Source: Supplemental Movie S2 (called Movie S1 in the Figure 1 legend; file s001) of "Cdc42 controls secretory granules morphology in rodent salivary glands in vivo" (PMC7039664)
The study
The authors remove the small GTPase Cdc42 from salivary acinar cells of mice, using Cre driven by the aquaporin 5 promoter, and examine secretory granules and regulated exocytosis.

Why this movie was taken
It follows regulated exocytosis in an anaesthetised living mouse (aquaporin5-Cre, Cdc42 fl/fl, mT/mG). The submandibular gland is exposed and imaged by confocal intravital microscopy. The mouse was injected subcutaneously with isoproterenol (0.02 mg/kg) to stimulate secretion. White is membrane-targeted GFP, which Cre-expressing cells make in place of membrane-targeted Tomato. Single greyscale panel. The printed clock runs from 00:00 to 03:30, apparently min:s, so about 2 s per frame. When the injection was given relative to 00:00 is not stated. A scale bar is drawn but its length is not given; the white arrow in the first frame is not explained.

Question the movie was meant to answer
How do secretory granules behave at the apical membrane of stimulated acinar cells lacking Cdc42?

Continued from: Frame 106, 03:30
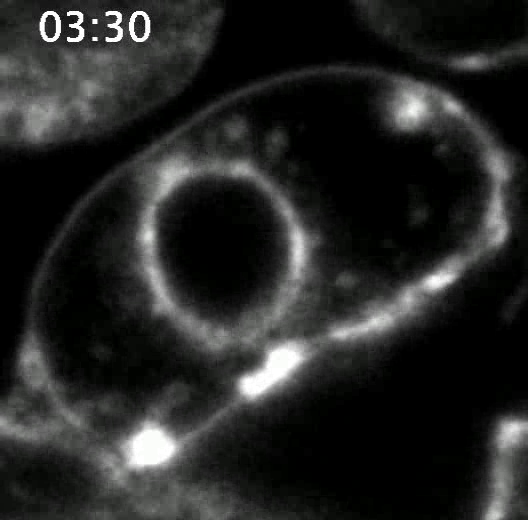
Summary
The acinar cell stores salivary proteins in granules. After β-adrenergic stimulation, these should fuse with the apical membrane lining narrow canaliculi. Membrane GFP would then spread into each fused granule and reveal it as a ring. In other work, actomyosin collapses the granule in about a minute.

Here two bright patches, probably canaliculi, kept their form from 00:00 to 03:30. A granule-sized compartment was outlined from about 00:12 between the likely nucleus and the elongated canaliculus, was a clear ring at 00:16–00:30 and was filled and lost by about 01:08. A second, slightly nearer that canaliculus, formed from 01:16–01:20, was ringed by 01:32, shrank after 01:46 and was a bump by 02:24–02:28. A third, beside the nucleus, was dimly outlined at 01:36–01:38, ringed by 01:48, and shrank gradually to a faint bump by 02:44. A fourth was faint at 03:14–03:24. Above a knob on the smaller canaliculus, a ring seen from 01:34 stayed about the same size to 03:30, with a strand to the lumen at 02:22, 02:38, 03:14 and 03:26. Tissue movement repeatedly changed the optical section.

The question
The movie answers this only partly. The cell shows compartments that gain membrane GFP, stay roughly granule-sized and shrink one by one, without obvious swelling of the canaliculi. Three lasted about 55–70 s each (00:18, 01:38, 01:52, 02:44), so a large uniform delay is not visible in them; that the first two are separate objects rests on their offset and the authors' change of arrow. The ring at the smaller canaliculus, if one object, stayed open for almost two minutes and is the best candidate for slow integration (03:18, 03:30). The same group states that granule fusion still occurs in this mouse but membrane integration is delayed (PMC13661217). One cell, one plane and no control cannot test that here, and endosomes remain a serious alternative.

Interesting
1. Ringed vesicles also lie beside the nucleus, away from the canaliculi (01:52, 02:44). They could be endosomes, perhaps carrying retrieved apical membrane, or granules joined to an unseen lumen. In parotid cells lacking Cdc42, small vesicles rise from about 8% to 26% of vesicles and GFP-positive clusters gather near the lumen (PMC13661217). Confidence is moderate that not all are fused granules. Fluorescent dextran placed in the lumen before stimulation, with endosomal markers and fast z-stacks, would separate these.

2. The ring above the smaller canaliculus gains and loses a strand through a knob that was there at 00:00. This might be a long-lived neck or granules fused in series. Confidence is low to moderate, because the link recurs but the lumen's glow overlaps it. Volume imaging with a luminal dye and an F-actin reporter would test continuity and coat assembly.

3. The border beyond the elongated canaliculus is thick and bright, while the segment between the canaliculi and the opposite border are thin. Folded membrane is likely, since salivary acinar cells keep patches of deeply folded basolateral membrane as a reservoir for expansion (PMC12970338); an oblique cut is possible. Confidence is moderate. Tomato imaging, electron microscopy and control cells would show whether this depends on Cdc42.

